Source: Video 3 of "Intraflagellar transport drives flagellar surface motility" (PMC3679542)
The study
The authors use live imaging, motor mutants, a dynein inhibitor and optical trapping to test whether IFT, the motor-driven transport along the flagellum, is involved in the gliding of cells over solid surfaces.

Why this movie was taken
It compares cells that have a single flagellum. Left panel, labelled WT (the text describes the controls as paralysed-flagella pf18 cells, so the exact strain is unsure); right panel, dhc1b-3, a temperature-sensitive mutant of dynein-1b, the retrograde IFT motor. The text discusses the mutant at restrictive temperature (37°C), but the caption gives no temperature. Bright field, no fluorescent marker; each panel shows a cell body with one thin flagellum. Recorded at 10 frames/s; no clock printed. Whole window 47.0 × 11.9 µm, scale bars 5 µm. The right panel is black in the last frame, apart from its label.

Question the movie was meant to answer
Do one-flagellum cells of each strain move over the surface, and if so in which direction relative to the flagellum, how far and how fast?

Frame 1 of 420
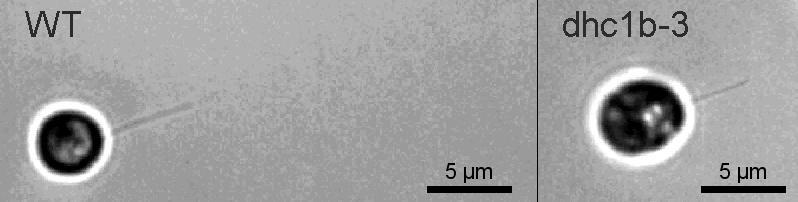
Each *Chlamydomonas* cell rests beside a single thin flagellum, an axoneme of microtubules wrapped in membrane, with microtubule plus ends at the tip and minus ends at the cell body. Inside, kinesin-2 carries IFT trains to the tip and dynein-1b brings them back. Membrane proteins stick to the substrate; FMG-1B was long the main candidate, but cells lacking both FMG1 forms still adhere and glide in other work (PMC12021028). If an adhered protein couples to a train, dynein-1b can no longer haul that train inward. It should instead pull the axoneme past the fixed point, dragging the cell with its flagellum leading. Gliding of this kind needs no flagellar beating, and a lone flagellum has no partner pulling against it, so the direction of force should be easy to read. The mutant tests whether dynein-1b supplies that force.

Both flagella extend nearly straight from the body, consistent with lying along the surface, though adhesion itself is not visible. About 5 µm of the WT flagellum and 3.5 µm of the mutant's show beyond the bright halo, which hides their bases. The shorter mutant flagellum could reflect impaired IFT, but one cell cannot establish that; in other work dhc1b-3 flagella shorten only over days at restrictive temperature (PMC4132587). A single frame cannot show whether either cell is gliding. The WT cell has open surface ahead of its tip, where dynein-driven gliding would take it.

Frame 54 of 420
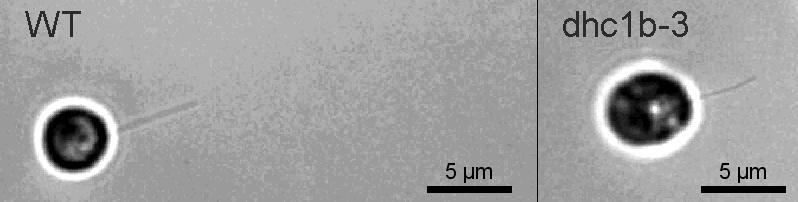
Neither cell has begun sustained gliding. Over 5.3 s the WT body and its flagellar tip creep together by about 0.3 µm, flagellum leading, or roughly 0.06 µm/s. *Chlamydomonas* glides at around 1–2 µm/s in other work, so the WT flagellum is probably stuck to the surface with few adhesions coupled productively to dynein-1b. The visible flagellum keeps its length as it advances, so the cell is not simply growing it outward.

The mutant also shifts about half a micrometre in the direction of its flagellum. Its body falls back slightly, then moves forward within the first 3 s, while the tip advances mostly later and the flagellum bends a little. The rocking body and changing internal granules suggest passive wobble about a compliant flagellum. The small net advance could be stage drift, fluid motion or residual dynein-1b activity, since the temperature is unknown. So far, the two strains cannot be told apart by motility.

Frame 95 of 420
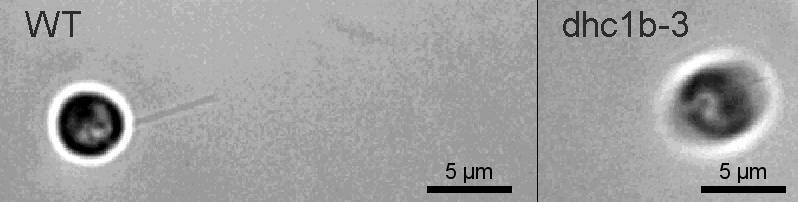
The WT cell has begun to glide, after about 2.7 s of almost no movement. Its body and flagellum then advance roughly 1.2 µm in under 1.5 s, flagellum leading, at about 0.8–1 µm/s, close to the usual gliding speed. The visible flagellum stays straight and near 5 µm long, so the whole cell is being hauled forward. The abrupt start fits dynein-1b engaging an adhered glycoprotein, or a restraining adhesion letting go. The body shifts first and slightly sideways, so passive repositioning may contribute to the first step.

The mutant body travels further, about 4 µm, of which some 3 µm comes in the last 0.8 s, starting with a 1.3 µm step within about 0.1 s. This is not gliding: the tip only continues its slow creep, another 0.5 µm or so at 0.1–0.2 µm/s. The body swings over its own flagellum, hiding most of it, and in the last 0.1 s leaves focus. Probably the flagellum remains attached while the body tips up about it, moved by fluid flow or flagellar beating, since the first step is too fast for diffusion of a cell this size. The steady creep of the tip could be residual dynein-1b traction or stage drift.

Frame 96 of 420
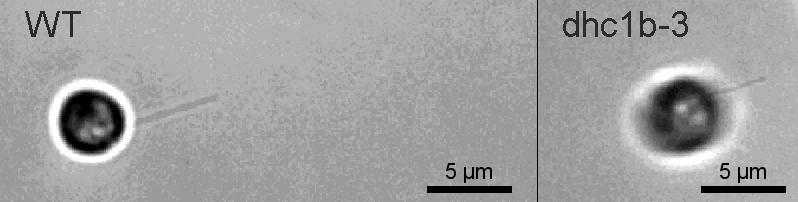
The mutant body springs back off its flagellum, undoing much of the earlier swing. It jumps about 2 µm away from the tip in roughly 0.1 s, near 20 µm/s, while the flagellar tip stays within about 0.3 µm of its place and some 3 µm of flagellum reappears. IFT motors move at only a few µm/s in other work, and dynein-1b would pull the cell toward its tip, so this is not gliding. The changed granule pattern shows that the body also rolled or tilted.

The body is probably tethered by an attached flagellum that was bent and has recoiled. Fluid flow, or a flagellar beat if this strain is not paralysed, could also drive it.

The WT cell shifts by only about 0.1 µm, compatible with continued gliding but too little to confirm it.

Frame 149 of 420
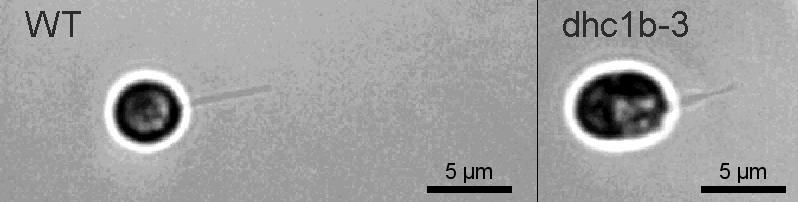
The WT cell glides properly, then nearly stops. For about 2.7 s its body and flagellum advance together by almost 3 µm, flagellum leading, at a fairly steady 1 µm/s. Over the next 2.6 s they add only about 0.5 µm, slowing to little more than a creep. The steady run with a straight flagellum of unchanged visible length is as expected if dynein-1b pulls the axoneme past adhered glycoproteins. The stall could mean that productive couplings were lost or that other adhesions resist the pull.

The mutant ends up moving the opposite way. Its body finishes its recoil, swings forward over the flagellum again by almost 2 µm, then falls back about 3 µm in some 1.6 s, ending about 3.6 µm behind where it began, rolling between round and oval outlines. Its tip retreats more smoothly, by about 1.7 µm at roughly 0.5 µm/s between about 10 and 13 s, even while the body swings forward, and then stays put. My earlier picture of a firmly held tip therefore needs loosening: the flagellum can slip or detach. When the body settles oval, the shaft near it blurs into a wedge while the outer part stays sharp, so the flagellar base is probably lifted or shaking. Slipping under passive load is probably simplest; kinesin-2 pulling against an adhesion would also move the tip this way, but the irregular body motion does not establish it.

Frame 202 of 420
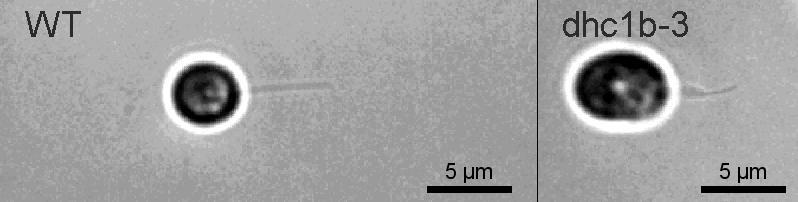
The WT cell resumes gliding after its stall. It barely moves for about 0.9 s, advances at roughly 0.5 µm/s for the next 1.7 s, then reaches about 1 µm/s, covering some 3.7 µm in all. Its tip advances as far as its body and the visible flagellum stays near 4.7 µm, so the cell is again hauled flagellum first. The tip keeps a nearly constant course while the body swings into line behind it, as expected of traction along the flagellum. The gradual acceleration suggests either more adhered glycoproteins coupling to dynein-1b or resisting adhesions letting go; bright field cannot distinguish these.

The mutant cell makes no net progress. Its tip stays within about 0.2 µm while the body rocks back and forth, then shifts sideways by about 1 µm, leaving the flagellum curved. The shaft next to the body is again blurred and fanned out while the outer part stays sharp. The distal flagellum is therefore probably attached and its base lifted or shaking, with the body wobbling passively on it. Failed gliding is consistent with impaired dynein-1b, but one cell at unknown temperature cannot prove it.

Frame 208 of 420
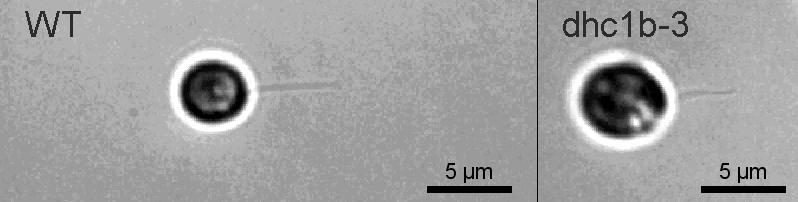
The WT cell keeps gliding flagellum first. Its body and flagellar tip both advance about 0.4–0.5 µm in 0.6 s, roughly 0.7–0.8 µm/s, and the visible flagellum stays straight and about the same length. The steady progress extends the run after the stall, consistent with dynein-1b still pulling the axoneme past adhered glycoproteins.

The mutant cell turns rather than travels. Its body goes from oval to rounder and its bright granules move to new places, as expected if it rolls and shows another side. It also swings about 0.8 µm sideways, mostly in one late step, while the tip stays within about 0.2 µm, the flagellum straightens and its shaft near the body comes back into focus. This strengthens the case for a passive body pivoting on an attached flagellum, perhaps relieving bending in it. About one mutant image in eight repeats the one before, so speeds read from single steps are only approximate.

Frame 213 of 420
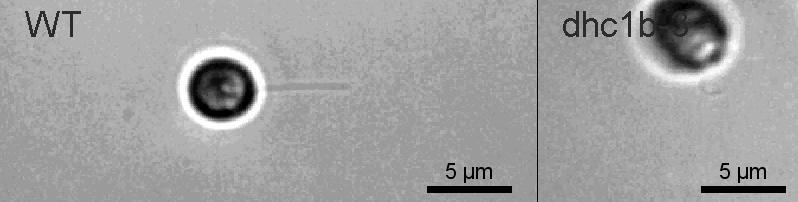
The mutant cell swings about its flagellum rather than gliding along it. Its body lurches about 1.7 µm toward the tip in roughly 0.1 s, then another 1.5 µm over the next 0.3 s, hiding almost the whole flagellum, while the tip slips back toward the body by about 0.4 µm. The body then jumps sideways by about 3.5 µm in a single step and softens in focus, leaving a faint hooked trace near the old tip position, probably the distal flagellum, its end now some 0.8 µm behind where it was. The direction of the first lurch would suit dynein-1b traction, but the tip retreats instead of advancing, and even allowing for repeated images the movement is too fast for IFT. Rearranged granules and the changed outline show rolling, so fluid flow or an active flagellar beat, acting on a body tethered distally, is more likely.

The WT cell glides on, its body and tip advancing about 0.5–0.7 µm in 0.5 s, flagellum first and straight. This roughly 1 µm/s pace matches its earlier steady run, as expected of sustained dynein-1b traction.

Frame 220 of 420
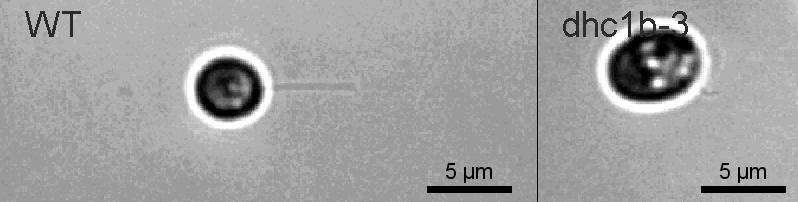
The mutant cell settles back from its sideways jump, still pivoting on a flagellum whose far end does not move. Its body returns about 3 µm, partly back behind the tip, quickly at first (around 5 µm/s) and then at roughly 3 µm/s, while the faint distal piece beside it stays within about 0.2 µm and loses some of its curve. A motor working along the axoneme should shift the tip together with the body, so neither dynein-1b nor kinesin-2 traction explains this. A slowing return probably reflects a bent, attached flagellum relaxing against fluid drag, although flow could also push the body back. The body sharpens and shows a broader oval and newly visible granules, so it has come back toward the focal plane and rolled; its long axis then keeps turning.

The WT cell glides on flagellum first, its body and tip each gaining about 0.4 µm in 0.7 s. At roughly 0.6 µm/s it may have slowed slightly, but the interval is too short to call another stall.

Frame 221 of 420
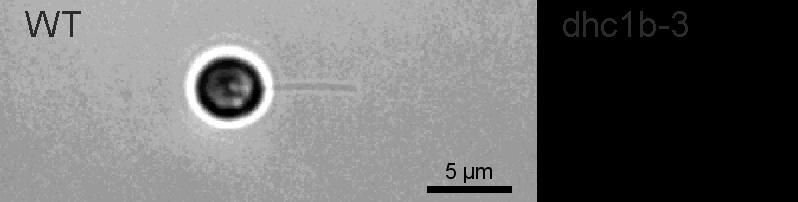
The mutant record ends here: its panel goes black, which says nothing about whether the cell detached, swam off or stayed put. In the 22 s available, this dhc1b-3 cell lurched, rolled and pivoted but never made a sustained run along the flagellum at gliding speed. The nearest was a slow creep of body and tip together, about 1 µm in the first 9 s, which stage drift could also give and which a tip retreat of about 1.7 µm then undid. Its flagellum was apparently attached for much of that time, so lack of surface contact alone is an unlikely explanation. Missing dynein-1b traction would fit, but so would a flagellum gripping too weakly or only distally, and with one cell at unknown temperature the movie cannot separate these.

The WT cell shows no resolvable advance in this 0.1 s, when even gliding at 1 µm/s would add only 0.1 µm, so a pause cannot be inferred. By my earlier estimates it has covered about 10 µm, flagellum leading, averaging near 0.5 µm/s because stalls interrupt runs at around 1 µm/s.

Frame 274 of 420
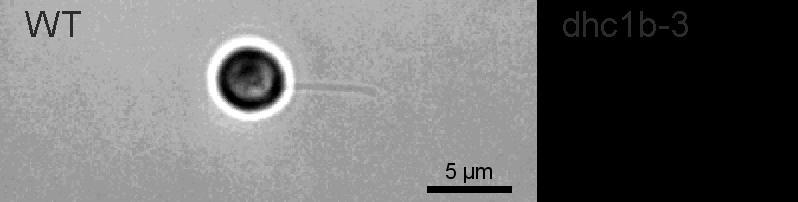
The WT cell's glide runs down into a second stall. Its body and flagellar tip first advance together by about 0.9 µm in 1.8 s, flagellum leading at roughly 0.5 µm/s, which supports the slight slowing suspected earlier. They then gain only about 0.2 µm over 2.6 s, before a small forward step near the end. Visible flagellar length stays near 5 µm, so the slower pace still belongs to the whole cell. Intermittent coupling between dynein-1b and adhered glycoproteins would explain this, as would other adhesions holding the flagellum back.

During the stall the distal flagellum curves, straightens and curves again. Its end is therefore probably not firmly fixed; it may be partly free, or bent when it meets resistance as the shaft is pushed forward. The body also shifts about half a micrometre sideways, and its changing granule pattern indicates slow rolling, probably passive pivoting about the flagellar base.

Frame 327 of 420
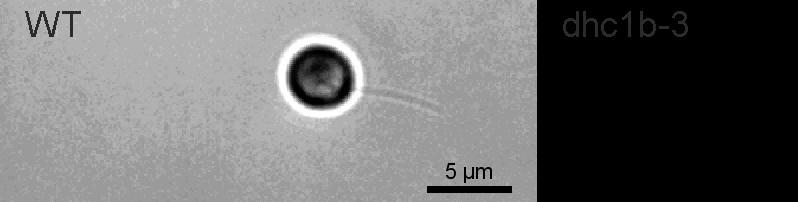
The WT cell recovers from its second stall and glides again, flagellum leading. Its body advances about 4 µm in 5.3 s, speeding up from roughly 0.5 to 1 µm/s within the first 2.7 s and then holding about 0.8–0.9 µm/s. The small step at the end of the stall was probably the start of this run. Visible flagellar length stays near 5 µm and the tip moves almost as far as the body, so this is whole-cell traction. Two stalls that each gave way gradually suggest that dynein-1b coupling to adhered glycoproteins builds up, or that resisting adhesions release.

The distal flagellum veers about 1 µm to one side and stays curved, while the body's path remains nearly straight. The leading flagellum is probably beginning to turn, with the body not yet in line behind it. The body briefly sidesteps about 0.4 µm and its granules shift, then partly return, as expected of a body rocking passively on its flagellum.

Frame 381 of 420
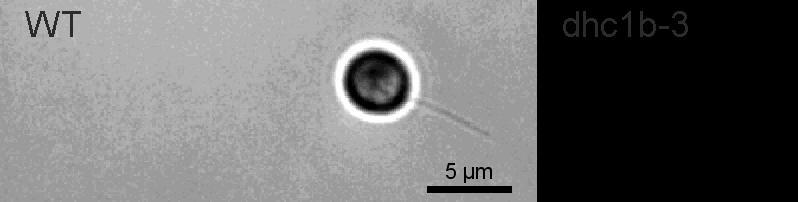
The WT cell slows briefly while its flagellum turns, then recovers. Its body moves at about 0.8 µm/s, averages only about 0.4 µm/s for some 2 s, dipping to near 0.2 µm/s at the end of that time, and returns to about 0.7–0.8 µm/s, covering some 3.4 µm in 5.4 s. The tip advances by about the same distance and visible length stays near 5 µm, so this is still whole-cell traction by the leading flagellum.

The slowdown overlaps with the strongest curvature of the flagellum, which peaks just before the slowest moment and straightens as speed returns. The flagellum may have bent because adhesions resisted dynein-1b's pull, then straightened once they released. However, it was already clearly curved while the cell still glided at full speed, so curvature alone does not stop it, and one overlap cannot show which caused which. The straightened flagellum now points about 25° off the body's earlier path, and the body's course bends that way over the last 2 s. This supports the turn I suspected: the flagellum sets direction and the body follows. By my estimates the cell has now glided about 19 µm in 38 s.

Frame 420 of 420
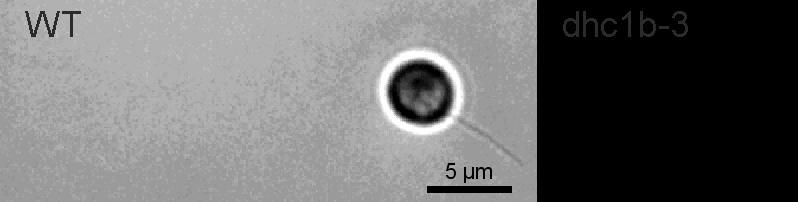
The WT cell keeps gliding to the end of the movie while its flagellum steers more sharply. Body and tip each advance about 2.5 µm in 3.9 s, averaging 0.6–0.7 µm/s with only a mild dip midway, and visible length stays near 4.7 µm, as expected if dynein-1b keeps pulling the axoneme past adhered glycoproteins. The flagellum turns a further 10–15° and the tip's course lies close to its axis, but the body follows a shallower path, only about 12° off its original line. My statement that the flagellum sets direction and the body follows therefore holds only with a lag: traction probably acts along the flagellum while the bulky body trails passively, not yet in line.

By my estimates, this cell glided about 22 µm in 42 s, flagellum leading, with two stalls. The dhc1b-3 cell made no sustained glide in its 22 s. That contrast suits dynein-1b as the gliding motor, but one cell per strain cannot prove it.

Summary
In gliding *Chlamydomonas*, membrane proteins stick to the surface. By the model from other work (PMC7759384), dynein-1b, coupled to these fixed points through IFT trains, pulls the axoneme past them, so the flagellum leads and the body trails.

The WT cell crept until about 8 s, then glided flagellum first at up to 1 µm/s. It nearly stalled at about 12–15.5 s and again at about 24–27 s, recovering gradually each time. It then glided to the end (41.9 s), with one slowdown while its flagellum was strongly curved. Visible flagellar length stayed near 5 µm, so the whole cell moved, rather than the flagellum growing. The stalls probably reflect lost dynein coupling or resisting adhesions.

The dhc1b-3 cell lurched, rolled and pivoted until its record ended at about 22 s. Its body often moved while its distal flagellum stayed nearly in place, as expected of a tethered cell moved passively or by beating. Its tip crept about 1 µm forward over the first 9 s, then slipped back about 1.7 µm within 3 s.

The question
The movie answers partly. The WT cell moves with its flagellum leading, about 22 µm in 42 s: roughly 0.5 µm/s on average and 0.8–1 µm/s in steady runs. Frames 96–149, 149–213 and 274–420 show body and tip advancing together. A third of the WT images repeat the one before; the regular pattern suggests slower recording padded to real time, but if not, the speeds would be about 1.5 times higher.

The dhc1b-3 cell changes position but does not glide sustainedly. Its early forward creep (about 0.1 µm/s) could be residual motor activity or stage drift, and by frame 208 its tip and body lie about 1 µm behind their starting places. Its body shifts by several micrometres in inconsistent directions, including jumps too fast for IFT motors (frames 87–88, 95–96, 208–213), so no gliding speed can be given.

The contrast supports a need for dynein-1b. However, there is one cell per strain, the temperature is unknown, and the mutant record is shorter, so motor loss cannot be separated from weak adhesion.

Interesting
1. The WT flagellum turned the same way by about 50° (frames 96, 213, 420). It hardly turned during the initial wait or the stalls, so turning goes with gliding. Adhesions coupled along one side of the axoneme might steer it, though chance could too. The turn is clear, the cause uncertain. Test: compare turning direction in many one-flagellum cells, with IFT and surface glycoproteins labelled.

2. WT stalls began and ended gradually. Flagellar curvature does not explain them: the flagellum was nearly straight in the first stall, bent only at times in the second, and clearly bent both at full speed (frames 315–330) and in the later slowdown (frames 340–356). Few engaged trains or resisting adhesions remain possible; I am unsure which. Test: image IFT-GFP in TIRF during stalls, and vary surface adhesiveness.

3. The mutant body pivoted while its distal flagellum stayed nearly fixed (frames 150–208), the shaft near the body often blurring while the outer part stayed sharp. Adhesion may persist distally without productive traction, though the flagellum sometimes slipped. I am fairly confident of the tethering, unsure whether flow or beating moved the body. Other work reports altered phototaxis in dhc1b-3 (PMC4132587), which implies that its flagella can beat. Test: record dhc1b-3 in a paralysed background at both temperatures, with tracer beads to detect flow.

